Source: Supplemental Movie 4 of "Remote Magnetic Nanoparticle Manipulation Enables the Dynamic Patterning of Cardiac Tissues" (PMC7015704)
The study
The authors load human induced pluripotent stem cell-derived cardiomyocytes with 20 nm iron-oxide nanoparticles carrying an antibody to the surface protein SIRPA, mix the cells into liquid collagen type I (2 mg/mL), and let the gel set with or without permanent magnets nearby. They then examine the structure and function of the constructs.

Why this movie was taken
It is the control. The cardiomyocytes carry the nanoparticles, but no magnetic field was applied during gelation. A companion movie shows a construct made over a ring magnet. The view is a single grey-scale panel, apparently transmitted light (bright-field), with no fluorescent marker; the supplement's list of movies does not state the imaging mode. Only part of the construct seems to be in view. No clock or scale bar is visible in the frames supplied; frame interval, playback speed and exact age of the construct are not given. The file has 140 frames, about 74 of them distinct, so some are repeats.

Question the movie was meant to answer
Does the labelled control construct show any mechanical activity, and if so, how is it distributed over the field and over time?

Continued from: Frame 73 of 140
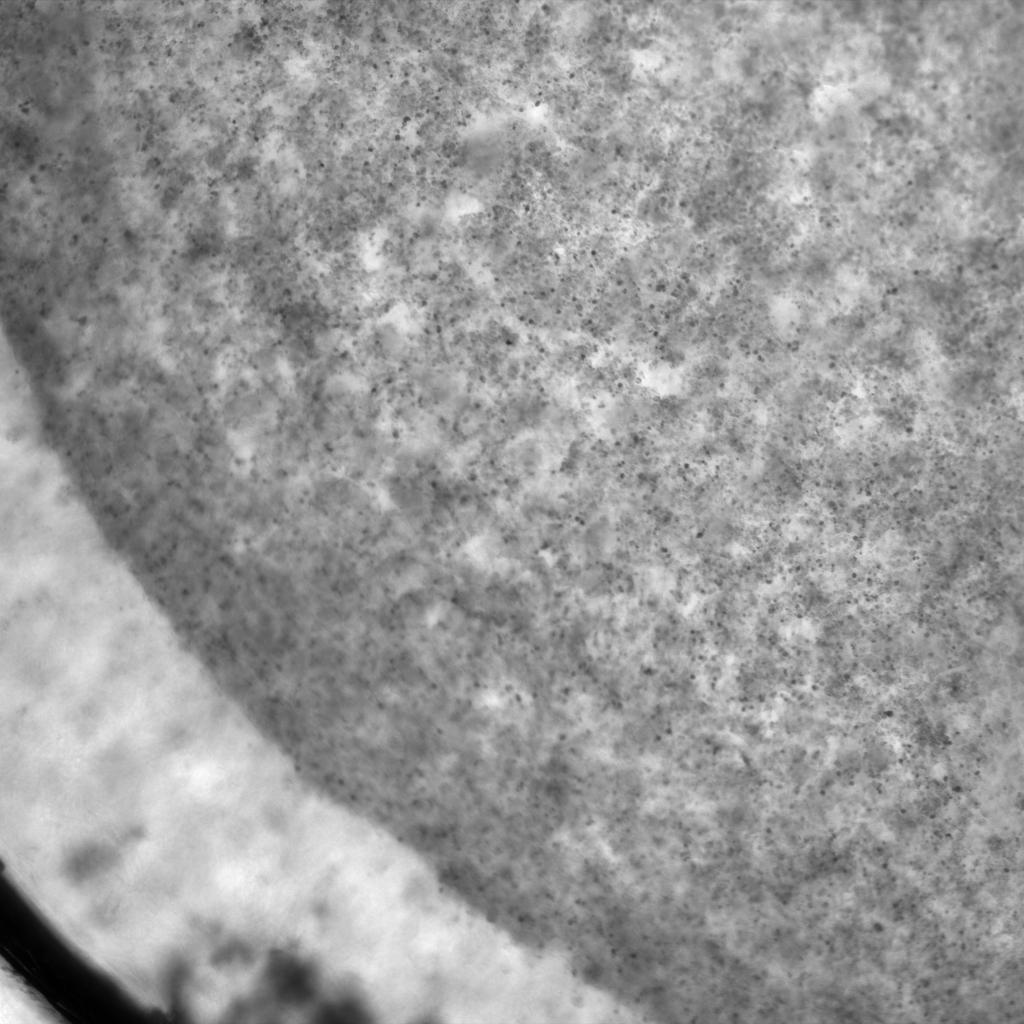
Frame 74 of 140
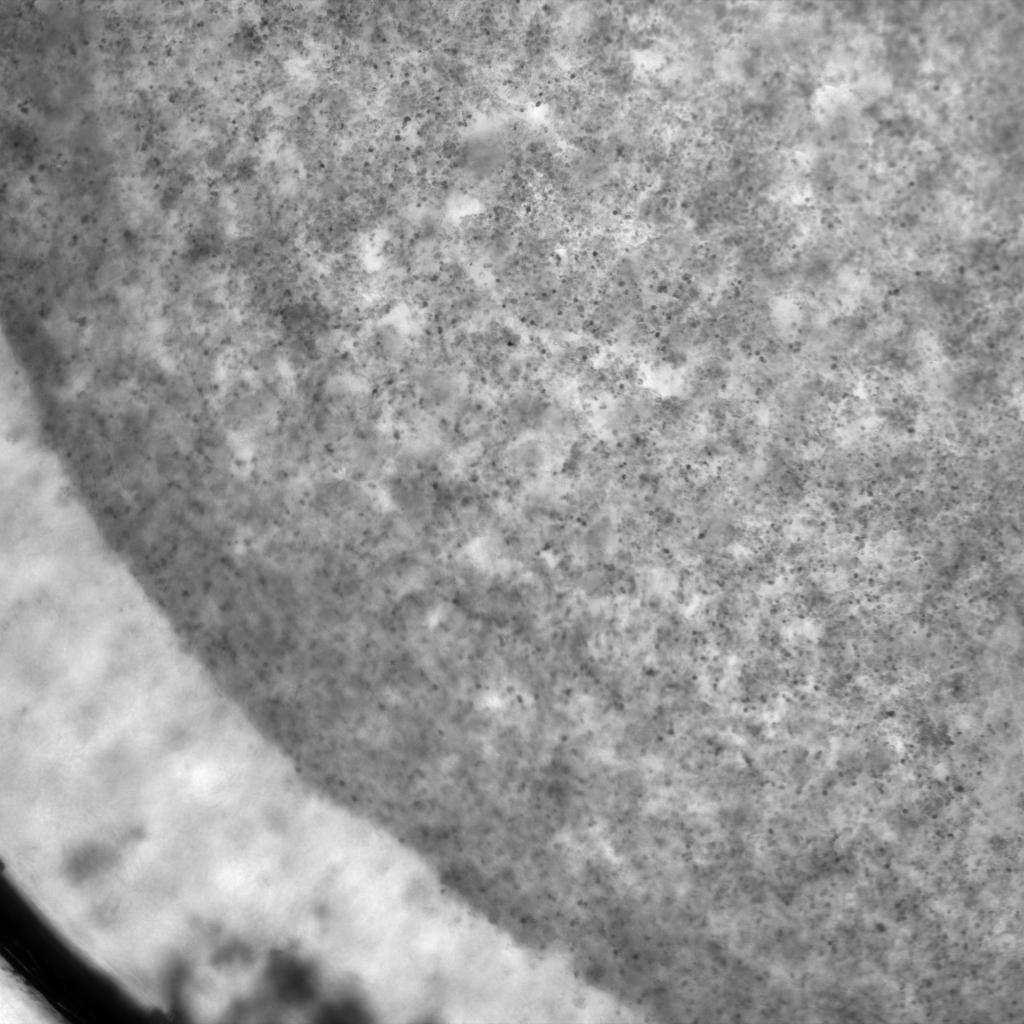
The upper interior is at the turning point of its seventh contraction stroke, but the rest of the construct is still moving. Between frames 73 and 74 the upper gel near the rim keeps almost the same position. Over the same step the lower interior and the deep far side shift away from the rim by about 0.2% of the field's width, a step as large as those seen in mid-stroke. The wall stays put.

So this is not a plateau in which the whole tissue holds force. Each region passes through its own turning point at its own moment: gel near the upper rim was most shortened at about frame 71 and is lengthening again, the centre was at its peak at about 73, and deeper tissue is reaching its own at about 74. Cross-bridge force is probably handed on from cell to cell in that order, with the collagen transmitting part of each pull ahead of and behind the band of active cells. Calcium is presumably already falling in the cells near the upper rim.

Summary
The construct is a collagen I gel full of nanoparticle-labelled human iPSC-cardiomyocytes that beats continuously, as a contraction wave crossing a shared mechanical network. Probably each beat starts with an action potential and calcium rise; sarcomeres shorten, adhesions load the collagen, and calcium removal then lets the gel recoil.

Tissue in the upper interior slides along the rim and back in strokes of about five frames each way. Return strokes run over about frames 8–13, 18–23, 28–33, 38–43, 49–53, 59–64 and 69–74, after the tail of an earlier one at 1–3. The visible tissue is smallest near frames 2, 12, 22, 32, 42, 52, 63 and 73, and about 1.5% larger midway between, so the returns are the contractions. Frame 1 is therefore already close to full shortening. The same 10.1-frame cycle continues to frame 140, almost 14 beats in all.

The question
Yes, the unpatterned control is mechanically active, and over the whole visible tissue. Upper interior, centre, deep far side, lower interior and rim all travel about 0.7% of the field's width per beat, while the wall stays fixed and debris in the gap only sways slightly. What differs is timing. Gel near the upper rim shortens first and the deep far side last, about four frames or four-tenths of a beat later, in the same order each beat. Area change is largest in the middle and deep interior, about 2%, and no ring or band of activity appears.

The frames advance the motion steadily and none is a repeat, but their interval is unknown, so beat rate and wave speed cannot be given. Force, the fraction of cells firing and the electrical activity itself are not reported. The ring-shaped companion also beats rhythmically, but without comparable timing or controls no effect of the magnet on beating can be judged.

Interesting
1. Contraction crosses the unpatterned gel as a wave. The delay is certain. Spread of excitation through gap junctions is the likely cause, since elastic drag should move neighbours almost in step, but viscous collagen could add delay. Voltage or calcium imaging with contraction blocked by blebbistatin would remove drag, and a gap-junction blocker would then test coupling.

2. The tissue shows no rest between beats: contraction and relaxation last equally long, and part of the field is shortening at every moment. A fast pacemaker at one edge would do this, and so would a wave circulating through the construct. In rings of hiPSC-cardiomyocytes, re-entrant waves run without long rests at about 2–4 Hz (PMC7070090). Re-entry here is only a possibility, because a quarter of a circuit at most is visible. Imaging the whole construct with a clock, and testing whether a brief pacing burst stops the wave, would decide.

3. The gel returns to the same place each cycle (compare 13 with 23, and 27 with 37), with almost no drift over 14 beats. Collagen probably acts as an elastic spring, and the edge is free enough to move with the tissue. Confidence in the elastic return is high over this short interval. Longer filming would show whether the cells slowly compact the gel.

